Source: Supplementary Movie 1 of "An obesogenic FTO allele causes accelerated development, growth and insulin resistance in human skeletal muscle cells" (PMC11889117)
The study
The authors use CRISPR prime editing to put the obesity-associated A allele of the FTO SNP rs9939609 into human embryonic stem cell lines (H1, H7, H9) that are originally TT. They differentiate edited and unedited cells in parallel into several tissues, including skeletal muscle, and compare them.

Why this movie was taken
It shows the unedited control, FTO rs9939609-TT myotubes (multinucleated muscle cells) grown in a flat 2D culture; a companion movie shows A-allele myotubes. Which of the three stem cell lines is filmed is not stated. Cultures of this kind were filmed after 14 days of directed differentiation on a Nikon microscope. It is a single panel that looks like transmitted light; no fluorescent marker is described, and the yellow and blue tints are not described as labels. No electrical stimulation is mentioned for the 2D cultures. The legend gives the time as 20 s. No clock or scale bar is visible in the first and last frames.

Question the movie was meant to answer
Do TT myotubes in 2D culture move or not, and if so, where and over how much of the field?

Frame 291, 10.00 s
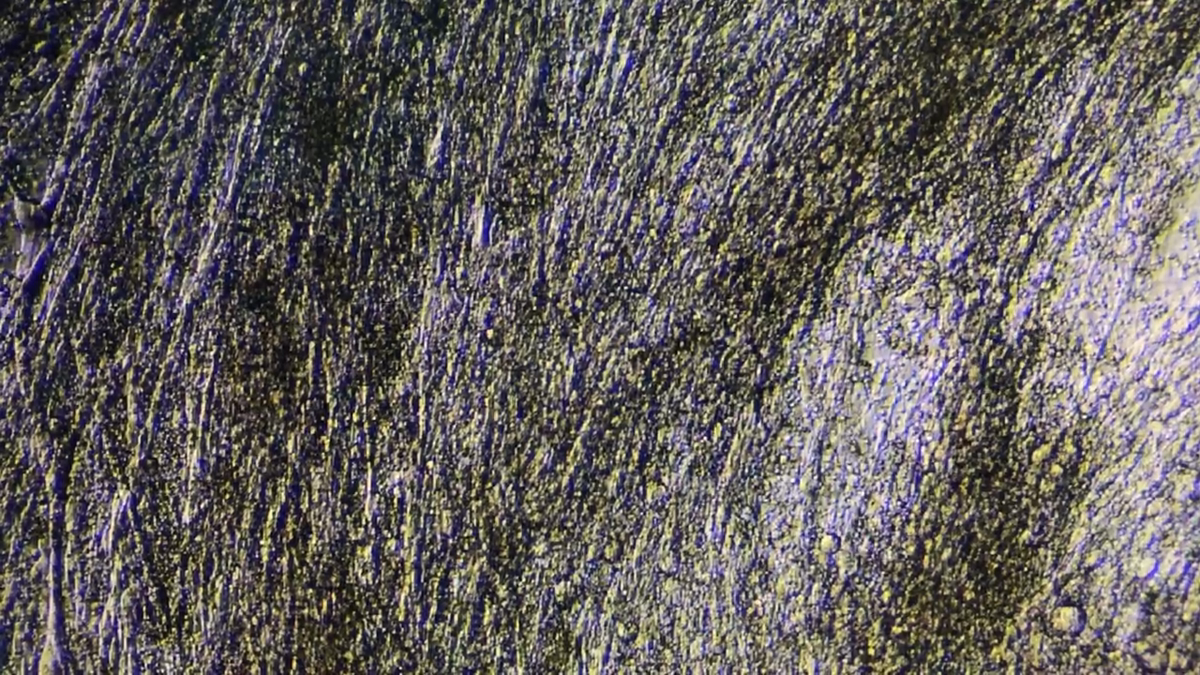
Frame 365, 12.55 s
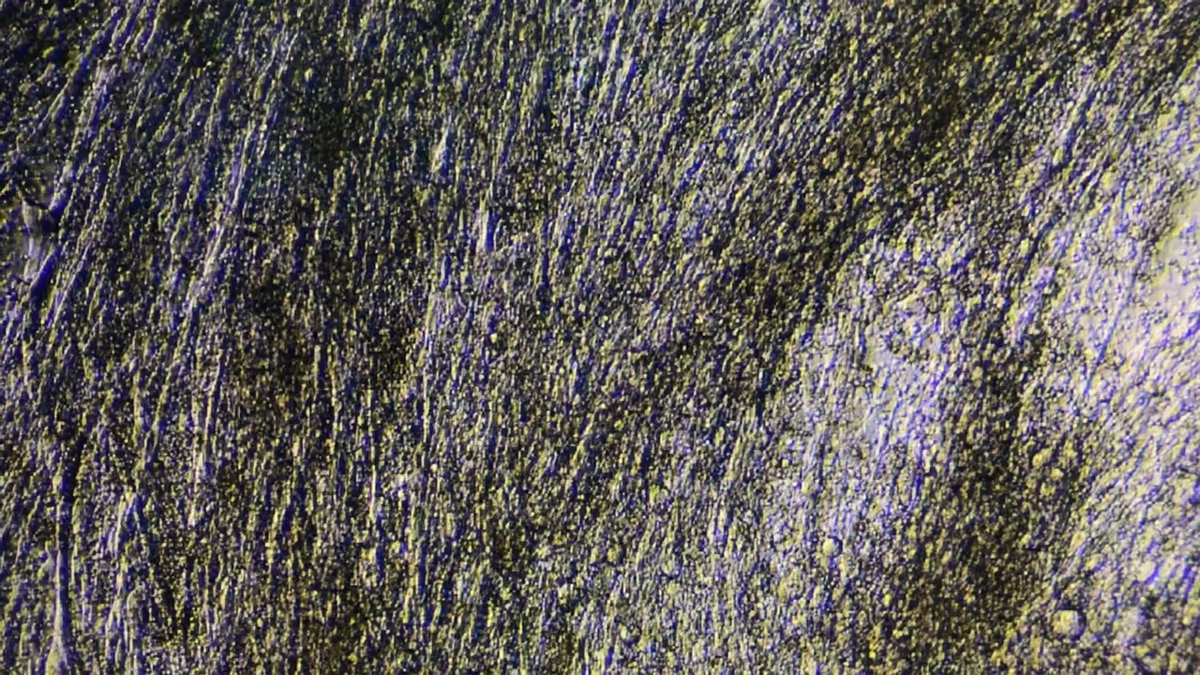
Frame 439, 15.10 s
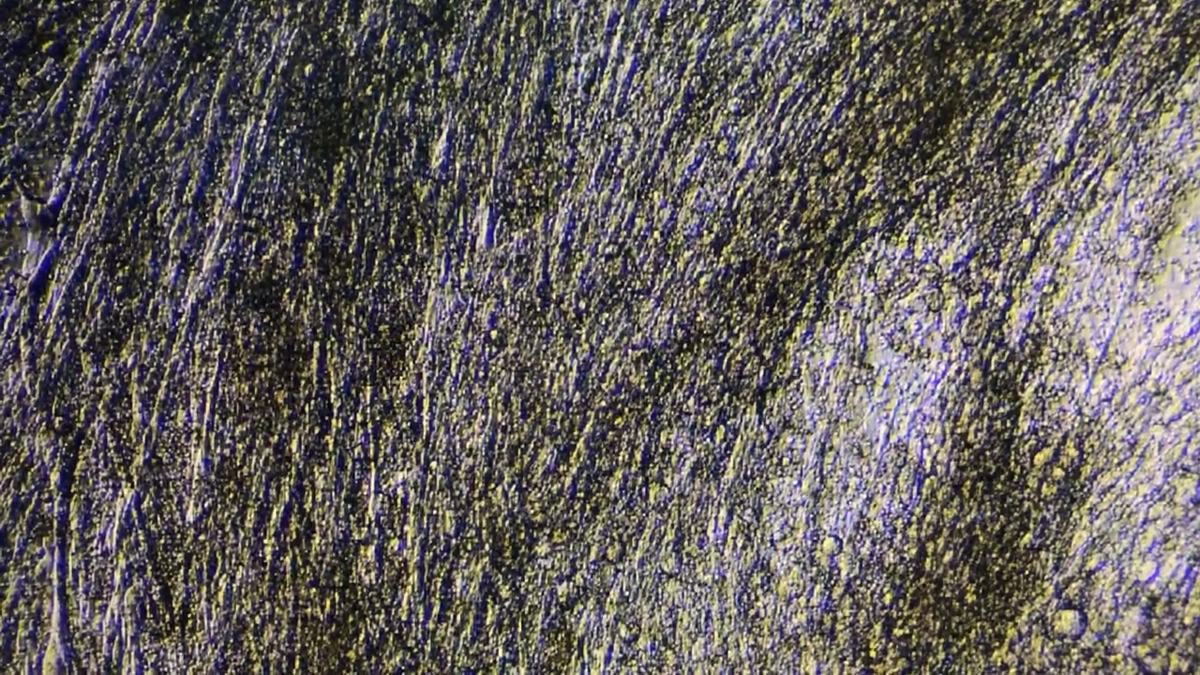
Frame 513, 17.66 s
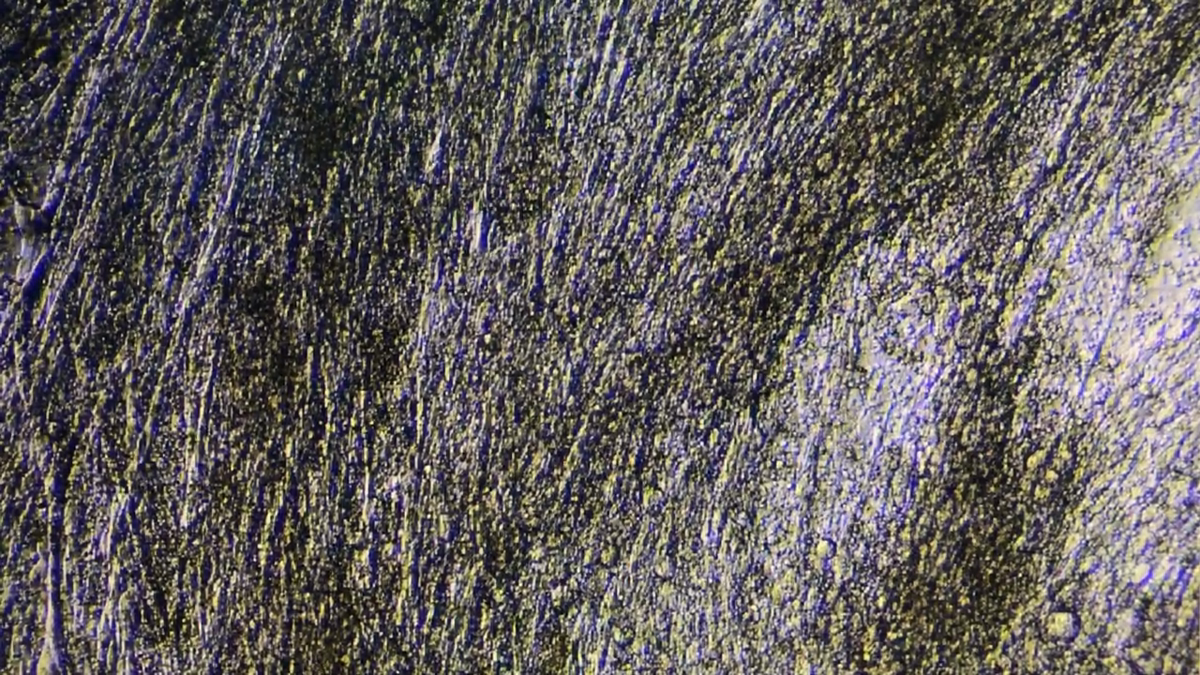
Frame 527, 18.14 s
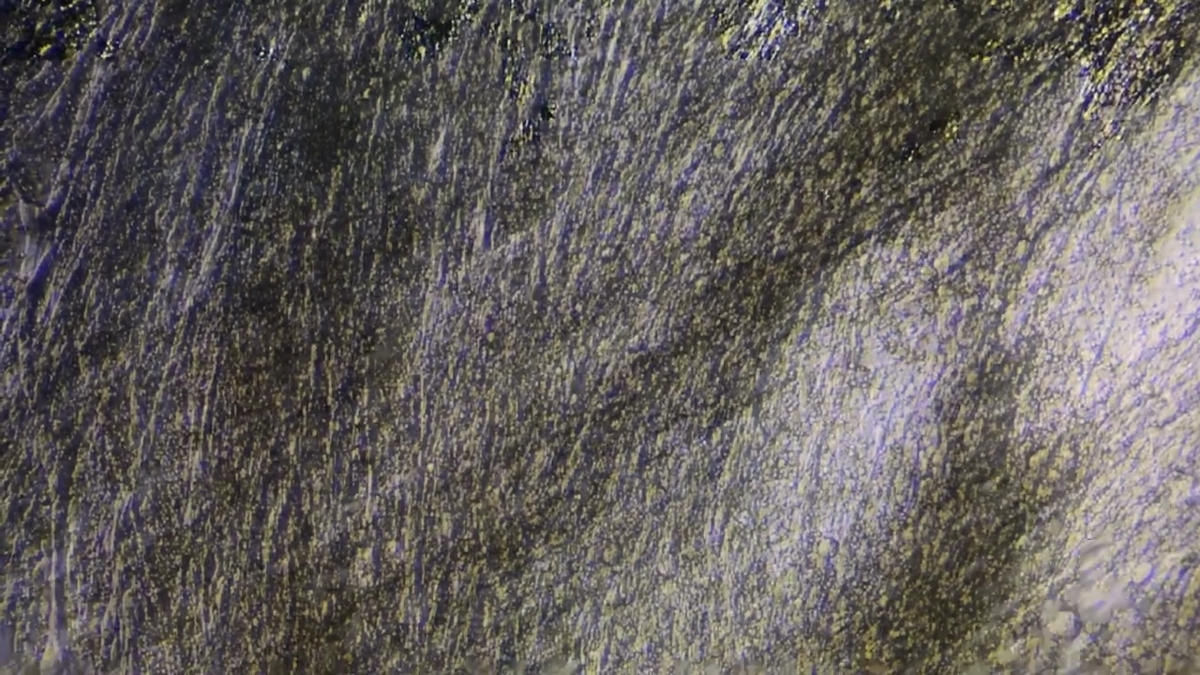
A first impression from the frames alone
One TT myotube unit speeds up while another in the same dish keeps a constant period. Measured twitch onsets of the strand are about 8.2, 9.3, 10.5, 11.6, 12.7, 13.7, 14.7, 15.8, 16.7 and 17.6 s, so its intervals fall from about 1.1-1.2 s to about 0.9 s. Over nearly the same window the fibre on the fibre-rich side twitches at about 8.3, 10.0, 11.7, 13.4, 15.0 and 16.7 s, a nearly fixed 1.65-1.7 s. Lamp warming, cooling or a change in the medium should usually act on both, so the steady second fibre weakens those explanations, which the notes had left open. A local change is more likely, such as slow depolarisation, calcium load or a changing conductance in the strand. Cooling on an unheated stage would be expected to slow firing, the opposite of what is seen. The two units may differ in temperature sensitivity, so a global cause is weakened but not excluded.

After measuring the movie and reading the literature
Two muscle-fibre rhythms quicken together, at unequal rates
In one 20-second film of unedited human muscle cells twitching on their own, one strand speeds up, and a second fibre first thought to keep constant time also speeds up, though less; the cause is untested.

No cause can be tested here: the movie has no temperature, light, voltage or calcium record, and only two of the four moving units beat often enough to show a trend. What can be tested is the first reader's contrast, one unit accelerating beside one that holds a fixed period. The first half is right; the contrast is not.

After camera drift is removed, one oblique strand dominates the motion. Its beat intervals shorten from 1.19 to about 0.95 s between 8.4 and 17.8 s, with onset errors near 0.01 s; the last interval rises slightly. Before the field was moved its intervals were 1.43, 1.33, 1.32 and 1.32 s, so the early fall rests mostly on the first beat. One smooth curve spans that move, across one hidden beat.

The second fibre, near the dark branched cell, moves about a pixel, but its six twitches are clear. Its intervals are 1.74, 1.67, 1.62, 1.63 and 1.55 s. Two onset methods give shortening of about 0.04 s per beat. Constant-period synthetic trains carrying the fibre's own noise never gave more than 0.019 in 200 trials. Measurement error therefore does not explain it, though five intervals cannot exclude a naturally wandering period. It quickens less than the strand, about 1.6 against 2.6 % per second, and strict proportionality is rejected. The other two units are sparse, and the one beside the strand does not keep quickening.

So 2 of 2 testable units quicken, and the steady neighbour that argued against a dish-wide influence is gone. A shared slow drive with unequal sensitivity is my preferred but uncertain account (0.45), with coincident local changes nearly as likely (0.40). Warming alone is doubtful: by analogy with human stem-cell cardiomyocytes, the strand would need 2.5-15 degrees in about 17 s. Playback drift cannot alone give unequal fractions, although the strand's twitches also narrow somewhat.

The A-allele 2D movie has too few contractions to test a drift. The paced A organoid keeps about 0.96 s without a trend, so a trend is not created by the tracking. Nothing here bears on genotype.

The paper uses these movies for contractile area; Fig. 2c and the passages searched plot no beat timing. Spontaneous firing of cultured myotubes is known, and frequency shifts with imposed current were recorded in rat. What remains is one instance of paired, unequal quickening in human cells, a modest case of known behaviour.

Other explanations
1. Local change in the strand with a steady second unit (the reader's reading): its premise fails, since the constant period is rejected against measurement noise. Two coincident local changes, including ordinary wandering of a spontaneous period or warm-up of each unit within an activity bout: about 0.40, nearly as likely as a shared cause. Depolarisation or calcium load is untestable here.
2. Lamp or stage warming alone: right sign, but the strand gains about 0.4 Hz in 17 s. By analogy with human iPSC cardiomyocytes at 0.026-0.16 Hz per degree (PMC10098744) that needs 2.5-15 degrees, implausibly fast. About 0.07 as sole cause. Cooling predicts the wrong sign.
3. Playback-speed drift: cannot alone give unequal fractions. Against my dismissing it, the strand's twitch half-width also narrows, 0.55 to 0.48 s, and its whole-waveform stretch falls to 0.84-0.90 in the last two beats against 0.82-0.85 for intervals. Faster beating can shorten twitches too, so this does not decide. About 0.06 as main cause.
4. Tracking or camera-shake artefact: very unlikely for both units; about 0.02.

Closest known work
Nearest: PMC5095645 (opened, passages). Cultured rat myotubes contract and fire spontaneously; mature myotubes are expected to be electrically independent, though many cultures showed synchronised bursts; depolarising current raised, and hyperpolarising current lowered, the frequency of subthreshold potentials. Same: unstimulated, self-excited units. Left as new: paired quickening by unequal fractions in a human 2D culture, in one movie.
PMC4672046 (opened, passages): human ES/iPS myotubes contract spontaneously and fire repetitively; no rate drift in the passages.
PMC7712960 (opened, passages): human iPSC myotubes contract spontaneously in 2D; measured mainly under stimulation.
PMC10098744 (opened, passages): human iPSC cardiomyocytes beat faster when warmed, with slopes varying widely between samples; cardiac, stepped temperatures.
PMC5760720 (abstract only): spontaneously contracting human PSC myotubes in 2D.

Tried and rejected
Joint run on three movies returned nothing; redone singly. A root calculation for hidden beats gave wrong roots and was not used. Apparent 1.6-1.9 s peaks in movie 2 proved to be single slow contractions, not a rhythm, so that periodicity score can mislead; the main-movie units were judged from onsets instead. For the left fibre, a strand-phase model fitted better than constant period (rms 0.041 against 0.056 s), but simulation rejected strict proportionality. A 3:2 relation was considered; phases wander, so no locking is claimed. Separate rise and relaxation stretch fits were too noisy to use.

